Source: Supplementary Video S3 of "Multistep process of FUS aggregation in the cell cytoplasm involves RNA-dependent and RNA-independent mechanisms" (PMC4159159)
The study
FUS is linked to amyotrophic lateral sclerosis and frontotemporal lobar degeneration. The authors express FUS variants that mislocalise to the cytoplasm in cultured cells, and follow how the protein is distributed under normal conditions, stress and reduced transcription.

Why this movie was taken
It follows cells chosen because, at time zero, their cytoplasmic FUS was diffuse with no pre-formed FUS granules; a companion movie follows cells that already had them. Live COS7 cells transiently express GFP-tagged FUS R522G (green), which carries an ALS-associated substitution in the nuclear localization signal. Green reports the FUS fusion protein only; there is no separate marker for other structures. Medium with sodium arsenite (0.5 mM, oxidative stress) was added 24 h after transfection. Confocal time-lapse, 63× oil objective, single panel. The printed clock runs from 0 to about 1 h 48 min over 104 frames, about 1 min apart on average; the legend says 1.5 h and the methods give 5 or 8 min intervals. No scale bar is shown.

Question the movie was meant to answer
Does the distribution of FUS R522G change during arsenite exposure in cells where it starts out diffuse, and if so, when, where and in what form?

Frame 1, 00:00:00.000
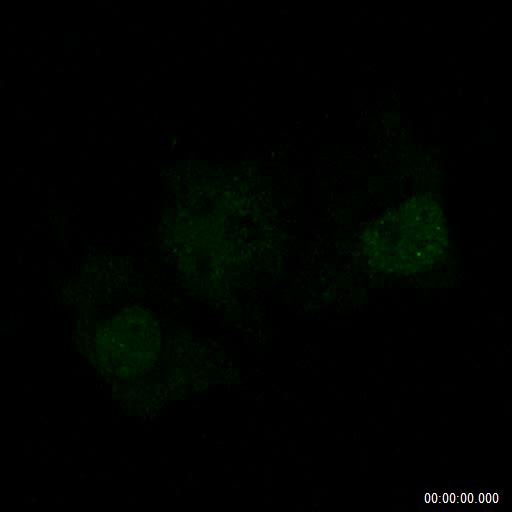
These COS7 cells are making GFP-tagged FUS R522G, an RNA-binding protein that normally shuttles between nucleus and cytoplasm but resides mostly in the nucleus, where it works in transcription and splicing. Transportin carries it back in by gripping its C-terminal PY-type nuclear localization signal. R522G weakens that grip, about 200-fold in binding measurements (PMC3466232), so more FUS stays in the cytoplasm. In other work, arsenite triggers eIF2α phosphorylation and stalls translation initiation; the mRNAs released from polysomes condense with RNA-binding proteins into stress granules, and cytoplasmic FUS mutants often join them. This experiment asks whether arsenite drives that shift when FUS begins dispersed.

At time zero FUS is still largely dispersed. The lower-left cell keeps a substantial share in a round, probably nuclear compartment, with a fainter haze through the surrounding cytoplasm, so import is impaired rather than abolished. The upper-middle cell shows the weakest contrast: a central, probably nuclear region holding two dark voids, possibly nucleoli, is less than twice as FUS-rich as the cytoplasm beside it. The right-hand cell concentrates FUS in a compact region, possibly its nucleus, although without a DNA marker that is uncertain. A few tiny puncta dot this region and the lower-left compartment, but no cell shows a population of large cytoplasmic granules. The dim signal could hide small assemblies.

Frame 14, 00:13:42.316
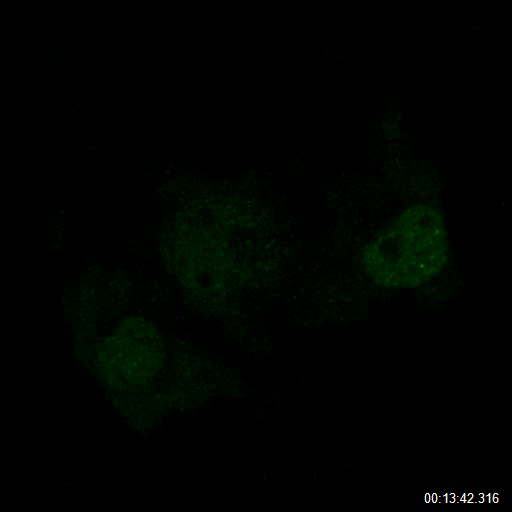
Nearly 14 minutes into arsenite, FUS R522G remains dispersed, with no cytoplasmic granules emerging in any of the three cells. This fits the lag known from other work: arsenite must enter, stress the cell and activate an eIF2α kinase, then ribosomes must run off before enough free mRNA accumulates to nucleate stress granules. The movie has no marker for those steps, so granules lacking FUS could already exist.

The right-hand cell's compact region now looks more convincingly nuclear: FUS fills it around two rounded voids, probably nucleoli, at about five times the level of the haze outside. Its brightest puncta hold their places throughout, so they are probably pre-existing nuclear assemblies rather than a stress response. In the upper-middle cell, the void-containing nucleus remains less than twice as FUS-rich as the adjacent cytoplasm, the most even partition of the three. The lower-left nucleus looks notched, through deformation or a slight focal shift. All three cells brighten by roughly a tenth without becoming granular, through continued synthesis or a small focal change.

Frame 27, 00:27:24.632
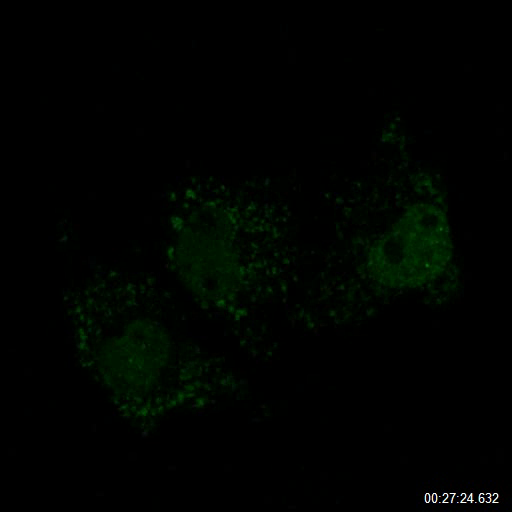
Arsenite has probably driven what these frames show: cytoplasmic FUS R522G in all three cells leaves its dispersed state and gathers into many small granules. The upper-middle cell, whose FUS is the most cytoplasmic relative to its nucleus, leads: faint clusters appear at about 16-18 minutes and are distinct by 20. The other two cells follow at about 20-21 minutes, and the granules then brighten and coarsen. The haze between them fades, falling by roughly 40% around the upper-middle nucleus, so existing cytoplasmic FUS is probably being recruited; new synthesis would not clear it. Growth could come from further recruitment, fusion or both.

The timing and near-synchrony fit stress granules nucleated by mRNAs released from stalled translation, although only a marker such as G3BP1 would show that. Nuclear FUS stays mostly diffuse and does not fall in the upper-middle and right-hand cells as granules form, and the right-hand cell's nuclear puncta persist without multiplying, so assembly is confined to the cytoplasm. As its cytoplasm clears, the upper-middle nucleus stands out, supporting the nucleolar reading of its dark voids.

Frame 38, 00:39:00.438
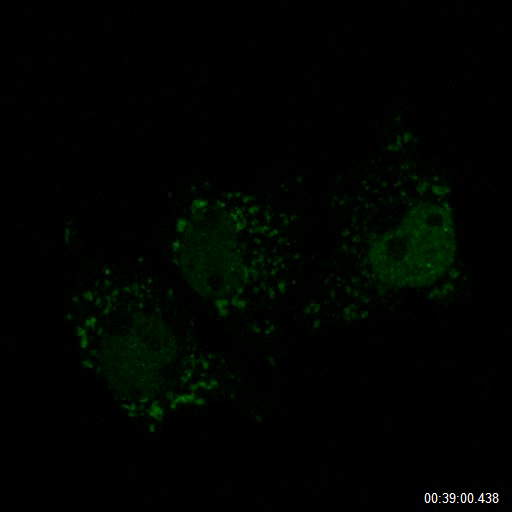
The cells have moved from making granules to consolidating them: cytoplasmic FUS R522G sits in larger, brighter assemblies separated by nearly empty cytoplasm. In the upper-middle and lower-left cells they have also become fewer. Along the lower edge of the lower-left cell, a row of small granules draws together into a bar by about 34 minutes, and granules beneath the upper-middle nucleus gather into a clump over the same period. This supports coalescence as one route of growth, though the darkening gaps suggest recruitment continues too. In other work, stress granules coarsen and gather near the nucleus partly through microtubule-based transport (PMC3132543). The upper-middle cell's FUS-containing area has shrunk by about 15% since the start, which fits such gathering or a retracting margin. The joined assemblies stay irregular, so they may be gel-like, or still separate granules packed too closely to resolve.

The right-hand cell coarsens less and is still adding granules, from about 43 to 56, perhaps because its mostly nuclear FUS leaves a smaller cytoplasmic supply. All three nuclei remain diffuse. The lower-left nucleus dims by about a tenth while widening by a similar fraction, so it is probably spreading; its neighbours do not dim, which argues against bleaching.

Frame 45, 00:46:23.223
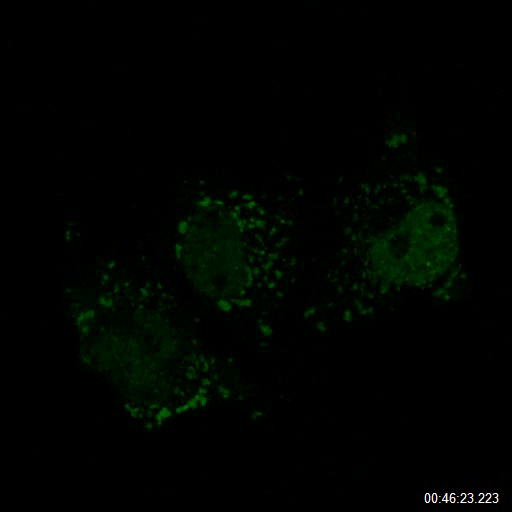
Cytoplasmic FUS R522G keeps consolidating, but slowly, as expected once most dispersed FUS has been used and growth depends on granules meeting. Below the upper-middle cell, a small cluster draws into one compact granule by about 45-46 minutes. The clump under that cell's nucleus also tightens, and the outlying granules at the right-hand cell's upper tip merge. Some assemblies therefore do compact after contact, which tempers my gel-like suggestion: they may relax like a viscous fluid over minutes. The lower-left cell's bar stays elongated, perhaps constrained by the cell edge or cytoskeleton.

The lower-left cell is changing in another way. From about 43 minutes its nuclear FUS haze broadens toward the outer margin and its border blurs, while marginal granules there become fewer. The nucleus may be shifting or flattening as the stressed cell changes shape; focal drift or FUS leaking out could look similar. Granules do not appear to be dissolving elsewhere, and the other two nuclei remain mostly diffuse.

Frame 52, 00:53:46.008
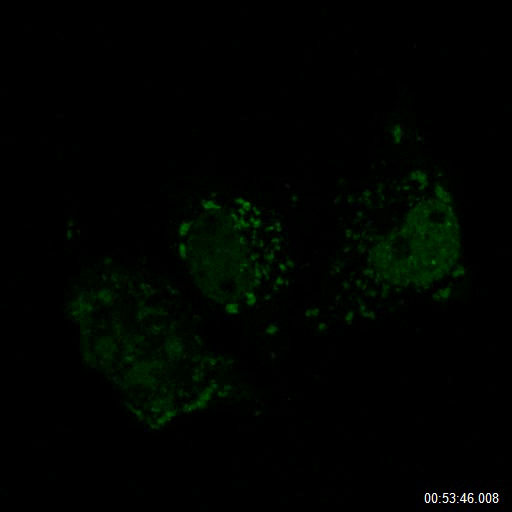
The lower-left cell is breaking away from the shared response: its nuclear and cytoplasmic FUS no longer form separate territories. By about 50 minutes its nuclear outline is lost, and uneven haze, small puncta and a few rounded patches fill the cell out to its angular margin, while many discrete granules fade or blur. Its granule signal has fallen by roughly a third since 42 minutes, yet total FUS in the optical section has risen slightly and the outline has not shrunk. That favours FUS mixing back through the cell, as if its nuclear barrier were failing under toxic stress, over granules simply leaving the section. The neighbours stay sharp, so stage-wide focal drift is unlikely. A cell that has thickened or lifted, so that the section crosses it at a different height, remains possible. Without a membrane or DNA marker, neither death nor granule dissolution can be concluded.

The other two cells keep nuclear FUS mostly diffuse and their granules intact. Beneath the upper-middle nucleus, an elongated granule draws into a compact body by about 50 minutes, and granules beside that nucleus crowd closer together. The bar along the lower-left cell's edge persists but thins, following the margin.

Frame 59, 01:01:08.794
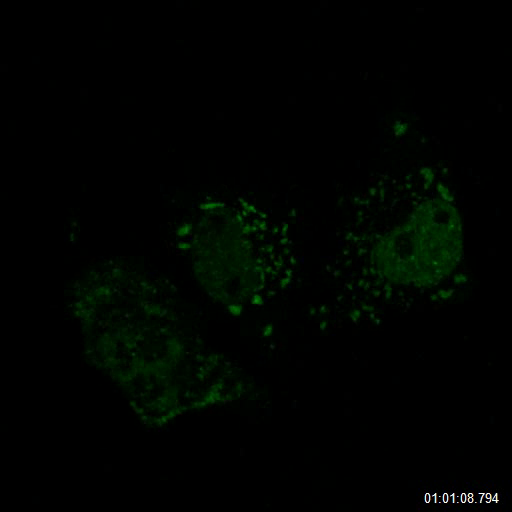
Granule formation has reached a near-plateau in the upper-middle cell, while the right-hand cell has kept accumulating: its cytoplasmic granule signal is about a third higher than at 46 minutes. That lag fits its later start, and a continuing supply of FUS from its richer nucleus is possible, although nuclear FUS has not fallen. In both cells the granules shift and reshape but neither merge wholesale nor disperse. The upper-middle cell's FUS now occupies about a quarter less area than at the start, so its granules lie closer to the nucleus. They respond to their surroundings: beside that nucleus, a gap opens between two granules and the nuclear edge, and the lower one turns from lying along the nucleus to pointing away from it by about 61 minutes. A granule at the top of that nucleus stretches into a short bar. Cytoskeletal tension or a moving nucleus could be pulling them. Both nuclei keep diffuse FUS around nucleolus-like voids.

The lower-left cell does not recover. Its haze and fine puncta still fill the former nuclear region, now interrupted by rounded FUS-poor spaces, perhaps vacuoles or displaced organelles. Its marginal bar draws out thinner along the edge. Persistence over about ten minutes makes a passing focus change less likely, but a lasting change of cell shape and a failed nuclear barrier both remain possible.

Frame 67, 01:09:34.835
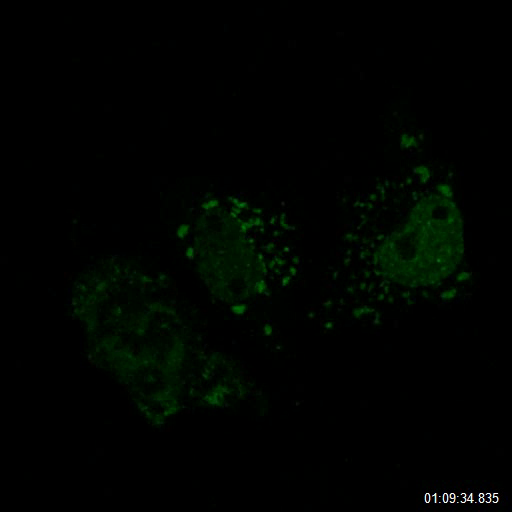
The granules in the upper-middle and right-hand cells keep remodelling without clear net assembly or dissolution, so both cells are now near a plateau, and the granules behave as deformable bodies. The bar above the upper-middle nucleus shortens by about a third and thickens, mostly after 65 minutes, as expected if a stretching force eases and surface tension pulls it in. Beside that nucleus, the granule that had pointed away rounds up and moves back against the nuclear edge by about 65 minutes, so its earlier turn was temporary. Another slides up the opposite edge into line with a thin streak of FUS. The right-hand cell's outermost granule moves inward, but a faint FUS haze still fills the process beyond it. It has therefore probably slid within the process, as motors or cytoplasmic flow could make it do, rather than being carried by a retracting tip. Both nuclei stay diffuse.

In the lower-left cell, the marginal bar breaks from about 64 minutes and ends as two separate patches, with the edge between them almost empty. Its FUS may have dispersed, or the margin may have retracted or left the optical section. Nuclear and cytoplasmic FUS remain indistinct.

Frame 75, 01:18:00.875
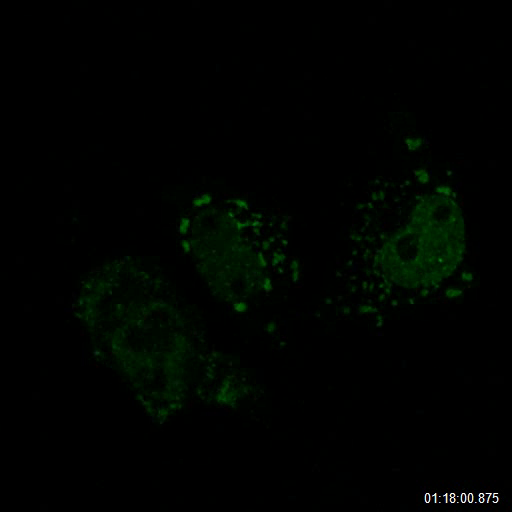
The upper-middle and right-hand cells keep their granules through continued arsenite, and contact between granules does not lead quickly to fusion. Beside the upper-middle nucleus, the two granules close up along the nuclear edge by about 75 minutes but remain separate. On the opposite edge, a granule and the thin streak join into a line near 73 minutes, then part. The bar above that nucleus stays short and thick, so its relaxation has lasted, although it tilts and shifts outward. Cytoskeletal forces probably still move these bodies. Some compaction continues: an arc-shaped granule below the right-hand nucleus draws into a short bar by about 74 minutes. The upper-middle cell's outlying granule dims, through FUS loss or movement out of the optical section. That cell's FUS has now drawn into roughly two-thirds of its starting area and its nucleus is narrowing, so the cell itself is probably contracting around its granules.

In the lower-left cell, haze now borders a broad, rounded FUS-poor area. This could be a vacuole, or a nucleus that has lost FUS; without a DNA marker, neither can be confirmed. The marginal patches weaken, and the large granules do not return.

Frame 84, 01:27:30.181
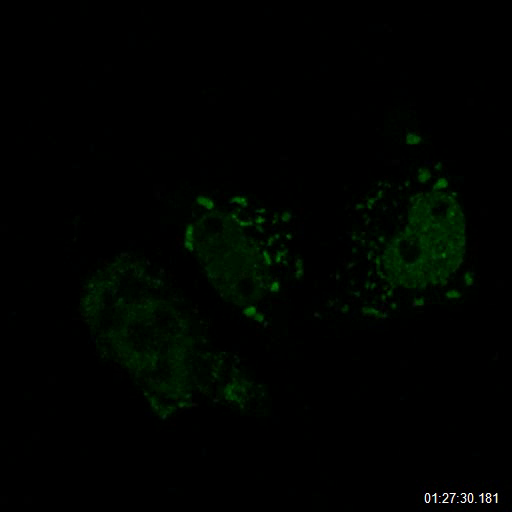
Granule coalescence continues, slowly. In the upper-middle cell, the two granules lying along the nuclear edge close their gap from about 81 minutes and form one continuous bar by about 86. It has not rounded up, so either mixing is slow or the contact is too tight to resolve. In the right-hand cell, two neighbours below the nucleus also link into a single elongated body by about 82 minutes.

The upper-middle cell's outlying granule moves abruptly. It smears into a streak near 82 minutes, then is compact and close to the granule at the nuclear pole by 84, touching it by 87. Its tiny companion comes inward too, which suggests a retracting cell process, although motor transport along a shared track is possible. The granule's renewed brightness argues against lasting FUS loss as the cause of its earlier dimming.

Nuclear FUS in both cells stays mostly diffuse. The lower-left cell shows haze, fading fine puncta and its two weak marginal patches, without recovery.

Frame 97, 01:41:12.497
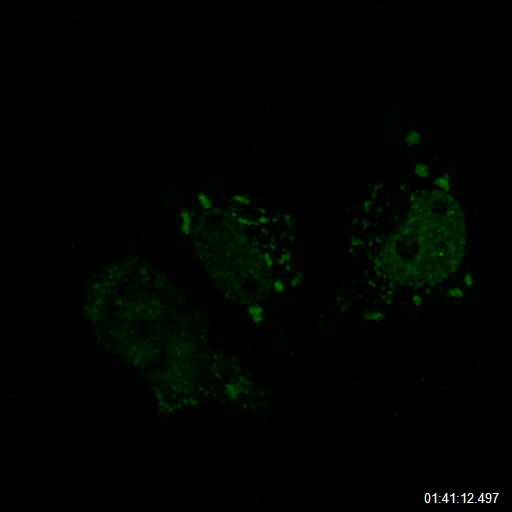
Granules that have joined now round up only slowly. In the upper-middle cell, the retracted granule and the one at the nuclear pole stay together for about 14 minutes and draw into a body roughly a fifth shorter and somewhat thicker, still faintly two-lobed at 101 minutes. That is slower than the compaction seen within minutes earlier, as a stiffer or more viscous interior would explain. The fused bar along the nuclear edge becomes knobbly from about 91 minutes, shifts outward and stays about two and a half times as long as wide. Cytoskeletal tethering could also hold these shapes: the granule above that nucleus swings more upright between about 97 and 99 minutes.

In the right-hand cell, small granules at the cytoplasm's outer fringe become fewer and the rest lie closer to the nucleus. They may have joined others, lost FUS or left the optical section. FUS stays mostly diffuse in both nuclei, so more than 80 minutes after granules appeared, assembly remains cytoplasmic.

The lower-left cell dims slightly, but in step with its neighbours, so bleaching could account for it. Its FUS-poor spaces lose definition, without recovery.

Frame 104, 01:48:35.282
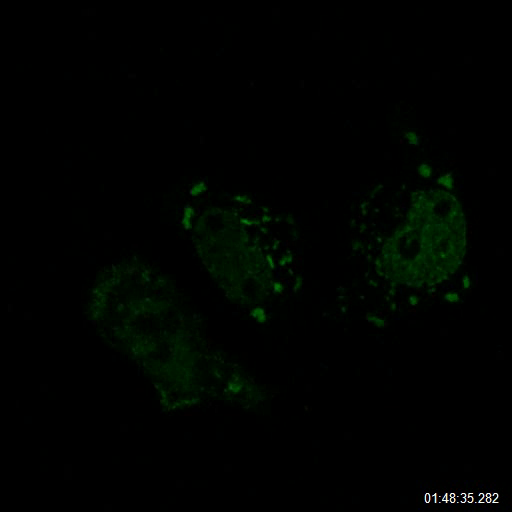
The FUS R522G granules end the movie still being moved and reshaped, with no sign of wholesale dissolution. At the upper-middle nucleus, the granule above the bar swings outward through roughly a right angle, fastest after 106 minutes, while keeping its rod-like shape. Such coherent turning suggests a cohesive body pulled by the cytoskeleton or a shifting cell edge. The two-lobed body at the nuclear pole grows still more compact yet keeps a slightly lobed outline, so it is relaxing over about 20 minutes. The knobbly bar still does not round up.

The right-hand cell's granules persist and its nuclear FUS stays mostly diffuse. The lower-left cell shows only haze, fine puncta and weak marginal patches.

Overall, initially dispersed cytoplasmic FUS moved into granules in all three cells within about 16-21 minutes of arsenite. In two cells the granules lasted to the end and remained cytoplasmic, while the area holding FUS shrank by about 40% in the upper-middle cell and 20% in the right-hand one, bringing granules toward the nucleus. Their identity as stress granules still needs a marker.

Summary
FUS normally resides mostly in the nucleus. R522G weakens transportin-dependent import, leaving more FUS in the cytoplasm. In other work, arsenite stalls translation initiation, and the released mRNAs condense with RNA-binding proteins into stress granules. Here, cytoplasmic FUS stayed dispersed through about 14 minutes. Small granules appeared at 16-18 minutes in the upper-middle cell and 20-21 minutes in the others. They brightened as the haze between them cleared, so existing FUS was probably recruited. By 39 minutes granules had enlarged, partly by joining neighbours; they were fewer in two cells but still increasing in the right-hand one, whose granule signal levelled off only at about 61-65 minutes. In the upper-middle and right-hand cells, remodelling and slower coalescence continued to 108 minutes without wholesale dissolution, while nuclear FUS stayed mostly diffuse and the area holding FUS shrank by about 40% and 20%, drawing granules toward the nucleus. The lower-left cell diverged from about 43 minutes: its nuclear boundary was lost by 50 minutes, most discrete granules faded or blurred, and it did not recover. Its total FUS signal did not drop as granules faded, which favours mixing within the cell over loss from the optical section.

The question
Yes: FUS R522G moves from diffuse to granular, in the cytoplasm, beginning at 16-21 minutes. The movie clearly answers when, where and in what form for these three cells. The 0- and 14-minute frames show the diffuse state, 27 minutes the many small granules, and 39 minutes larger ones; 61-108 minutes show persistence in two cells. It only partly establishes cause and identity. In the paper's untreated companion movie, a cell keeps cytoplasmic haze for six hours while its granules gather over hours, which supports arsenite as the trigger. That cell already had granules and was imaged earlier after transfection, so it is not a matched control. Without a marker these are only probable stress granules. The dim starting signal could hide tiny assemblies, and the lower-left cell's late state is ambiguous.

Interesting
1. Nuclear FUS stays mostly diffuse while the cytoplasm assembles granules, even in the right-hand cell, where the nucleus is FUS-rich and is not depleted as granules grow. Nuclear RNA may keep FUS soluble, or the nucleus may lack the stalled mRNAs that act as seeds. The observation is firm; the cause is a guess. Nuclear RNase treatment or optogenetic seeding, with a DNA marker, could test it.

2. Granules join but relax slowly: one joined pair beside the upper-middle nucleus took about 20 minutes to become compact, and the bar formed by about 86 minutes stayed elongated to the end. Stiffening or cytoskeletal pulling could explain this. I am moderately confident of slow relaxation, less so of true fusion. FRAP at early and late times, with and without nocodazole, and super-resolution imaging would help.

3. The lower-left cell loses its nuclear boundary and most granules while its neighbours persist. Nuclear barrier failure could redistribute FUS, but a change in cell height or shape remains possible; confidence is low. Z-stacks with G3BP1, DNA, nuclear-envelope and viability markers could distinguish these.

